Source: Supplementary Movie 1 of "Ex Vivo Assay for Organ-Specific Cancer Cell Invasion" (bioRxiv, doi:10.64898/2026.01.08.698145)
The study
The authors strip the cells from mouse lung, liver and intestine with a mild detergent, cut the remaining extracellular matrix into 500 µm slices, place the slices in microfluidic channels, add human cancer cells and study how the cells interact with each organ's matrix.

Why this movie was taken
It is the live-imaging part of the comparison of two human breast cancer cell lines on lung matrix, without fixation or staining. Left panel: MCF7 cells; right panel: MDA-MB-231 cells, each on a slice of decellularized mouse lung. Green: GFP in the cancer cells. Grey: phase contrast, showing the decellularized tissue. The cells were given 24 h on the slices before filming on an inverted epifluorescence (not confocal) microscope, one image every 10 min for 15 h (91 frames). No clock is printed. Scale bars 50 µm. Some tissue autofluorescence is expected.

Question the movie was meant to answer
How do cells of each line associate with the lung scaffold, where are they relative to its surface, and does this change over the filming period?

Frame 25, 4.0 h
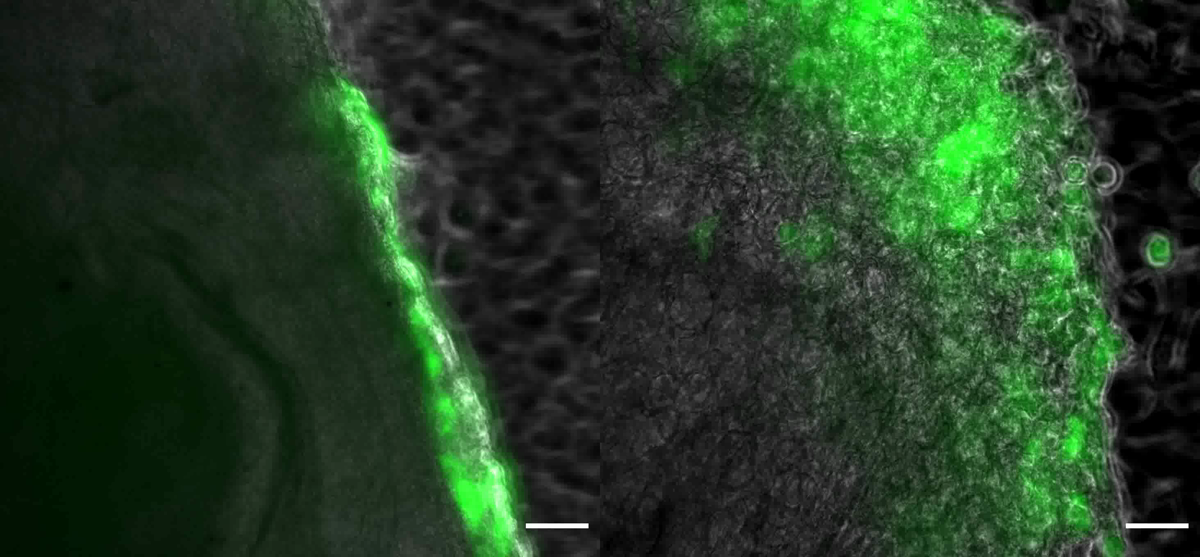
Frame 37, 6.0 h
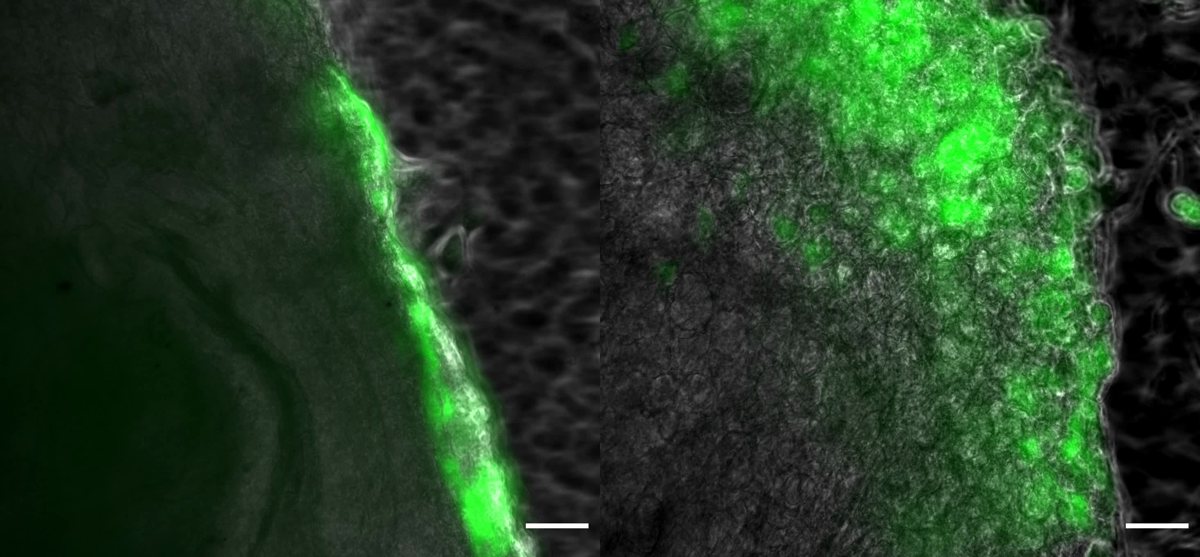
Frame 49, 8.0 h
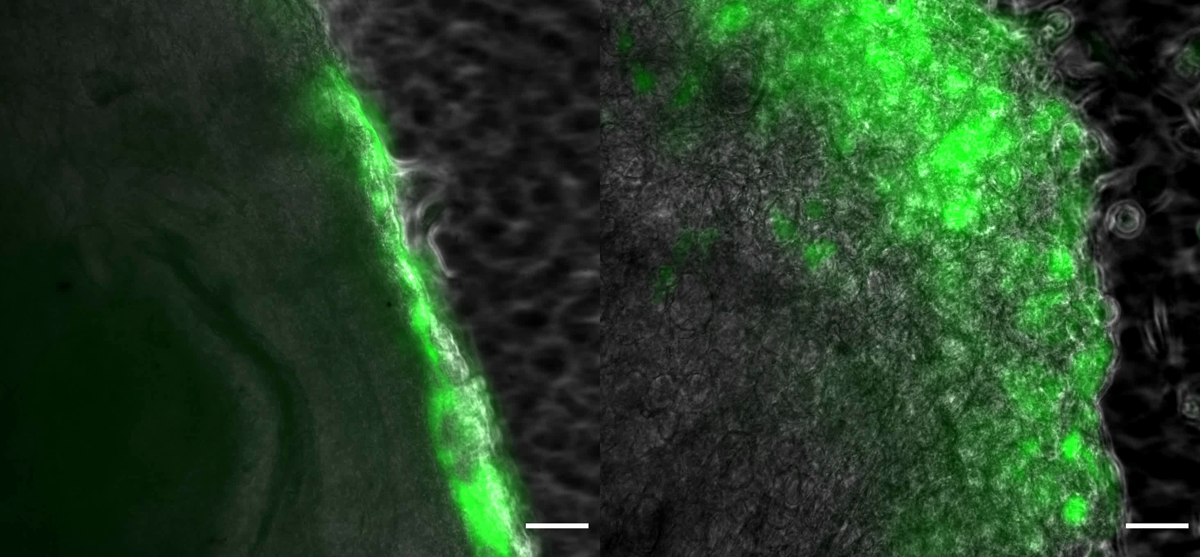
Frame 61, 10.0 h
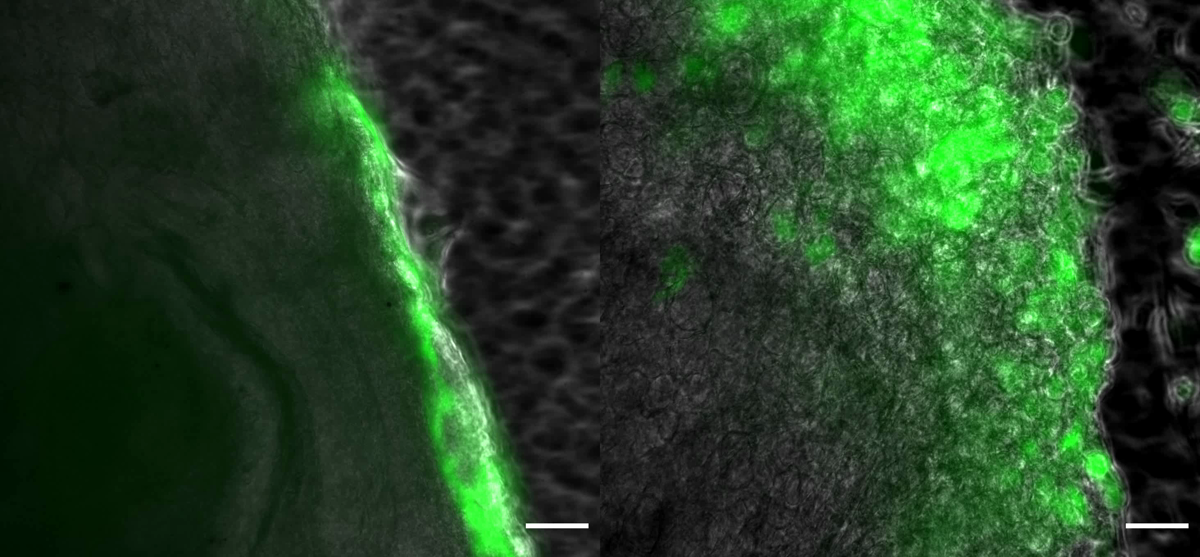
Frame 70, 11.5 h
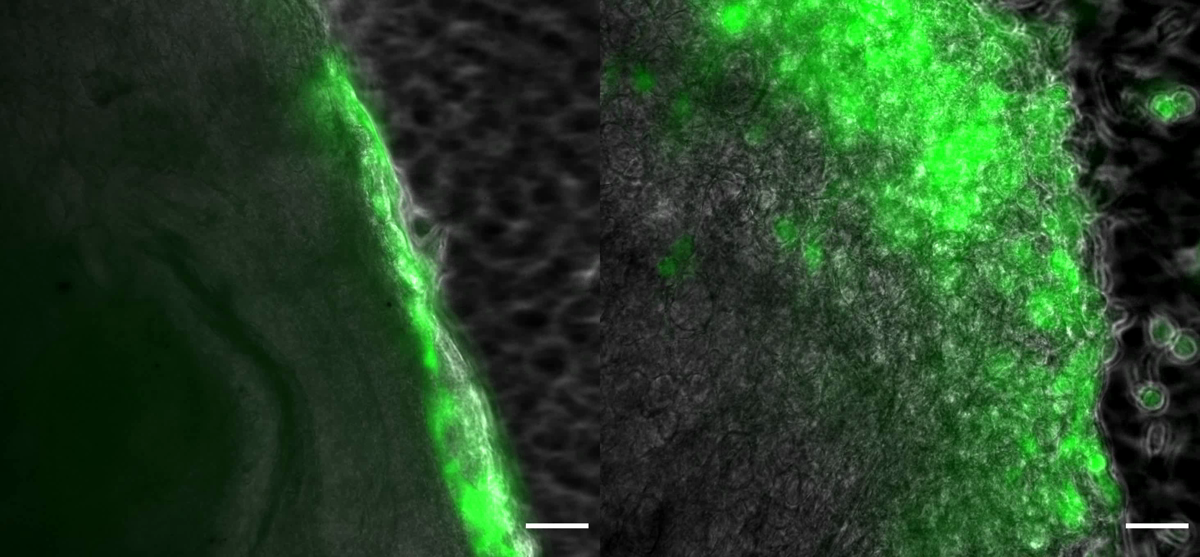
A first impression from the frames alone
Deep cells advance in short steps and then park, while the main patch stays put. Seen: single signals stretch, then reappear compact about 20-35 µm farther from the edge (near 3.2-3.7, 5.2-6.0 and 7.7-7.8 h). From about 7-8 h small signals occupy upper inner ground that was empty of GFP at 0 h, and most then stay for hours. Known: mesenchymal cells on fibres move by extending forward and then releasing the rear. Inference: deep spread may be set by rare stick-slip steps of a few cells, perhaps as they pass pores or alveolar walls, so endpoint counts or mean speed would miss it. A focus change could mimic arrival, but the stretch-then-compact sequence with fading of the old position favours real movement in at least one case.

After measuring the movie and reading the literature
One deep cancer cell hops, then parks
In a cell-free mouse lung slice, one of the four followed deep groups of fluorescent breast cancer signal made one clear 17-19 µm hop and then stayed within about 3 µm for seven hours, while the others wandered, stretched and pulled back, or arrived without a clean hop.

Among four inner MDA-MB-231 signals or groups that could be followed in this lung slice, one shows a clear hop and a lasting rest. The general rule proposed by the first reader does not hold.

The clear case streamed out of the main patch between about 2.8 and 3.7 h and rested near one site. Its next shift was not a clean step: it took about 50 minutes and included a partial return, at a frame where the file itself is refreshed. After a second rest of 1.5 h it moved 17-19 µm within one 10-min interval, at 7.7-7.8 h. A small foot lay ahead of it first. The new site gained and the old site lost signal by about eight standard deviations of ordinary frame changes, while the group total was unchanged across that interval. The tissue stayed in focus and in place. It then remained within 1.7 x 3.2 µm for all of the last 44 frames.

Evidence against a simple story is real. The group's signal had risen about 38% over the preceding 1.5 h, so other material entered the area. A neighbour stretched towards the same place one frame before the hop. Exchange between touching cells is therefore possible.

The other signals differ. One made seven large moves and finished where it began. Another made two. The lower group stayed in a 10 x 15 µm area but kept reaching out and pulling back. A signal at the patch margin parked for hours with no hop. The main patch brightened and its threshold border moved inward, though brightening alone could shift that border. The abrupt change of the lower signal at 4.0 h falls on a file refresh.

Repetition cannot be tested: all three other movies are fixed tissue. The MCF7 half shows no inner signals at six frames viewed.

The paper uses this film only for adhesion and transparency and gives averages over seven days. The behaviour is known: the nearest result is this cell line extending, crossing and returning between 35 µm chambers; pore delay and release, hopping on patterns and backtracking in collagen are close. What is left as new is one example in native lung matrix. The movement is seen; single-cell identity is inferred; stick-slip adhesion and control by pores are untested. Labelled nuclei in confocal stacks, with the matrix imaged, would decide this.

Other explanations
1. Identity exchange or division involving neighbour N, 0.2. For: N stretches to (35,66) at frame 47. Against: N's signal is nearly unchanged (17.9k->17.0k) while the old A site loses about 8.5k and the new gains about 11.4k. The 2.9k mismatch is a caveat: part may have come from the link region.
2. Focus or depth change, 0.05 for the hop; higher for faint first arrivals (N, D). For: one plane, and rising signal before the hop. Against: flat sharpness and unchanged total at the hop.
3. Codec stepping. Accepted for the lower signal at 24->25 and for apparent stillness in frames 13-24, and possible for A's reversal at frame 37. Rejected for the hop at 48 and the later park.
4. Parked cell is dying, dividing or trapped. GFP kept, elongation 1.2-1.5, no split: no sign of lysis or division, but rest and trapping are not distinguished.

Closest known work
Nearest: PMC11338266 (opened in passages): MDA-MB-231 cells repeatedly extend a protrusion, transfer the body between two 35 µm chambers, and go back. Same cell line, extend-then-transfer, reversal. Differs: engineered hydrogel chambers.
PMC6627020 (opened in passages): HT1080 pore delay and rapid release, called saltatory locomotion. Differs: cell type, nuclei measured, collagen and microdevices.
PMC12392504 (opened in passages): models MDA-MB-231 hopping between basins and staying on rectangles. Differs: 2D patterns.
PMC6853323 (opened in passages): MDA-MB-231 backtracking and subdiffusive motion in collagen gels. Differs: gel.
PMC13728213 (abstract only): glioblastoma cells switching invasion phenotypes in brain slices.
What is left as new: one example in decellularized lung. No such report was found in 8 searches.

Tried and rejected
Drift (below 1 px). Focus jump at the hop (sharpness flat). Codec refresh as cause of the 47->48 hop (refresh is at 49). General hop-and-park rule (C, N, and E1 contradict it; D only partly fits). Unchanging main patch. 20-35 µm step size: the clear hop is 17-19 µm, the earlier shift is reversible and spread over 5 frames, and the first streak is longer with uncertain timing. Pore relation looked at by overlay only.

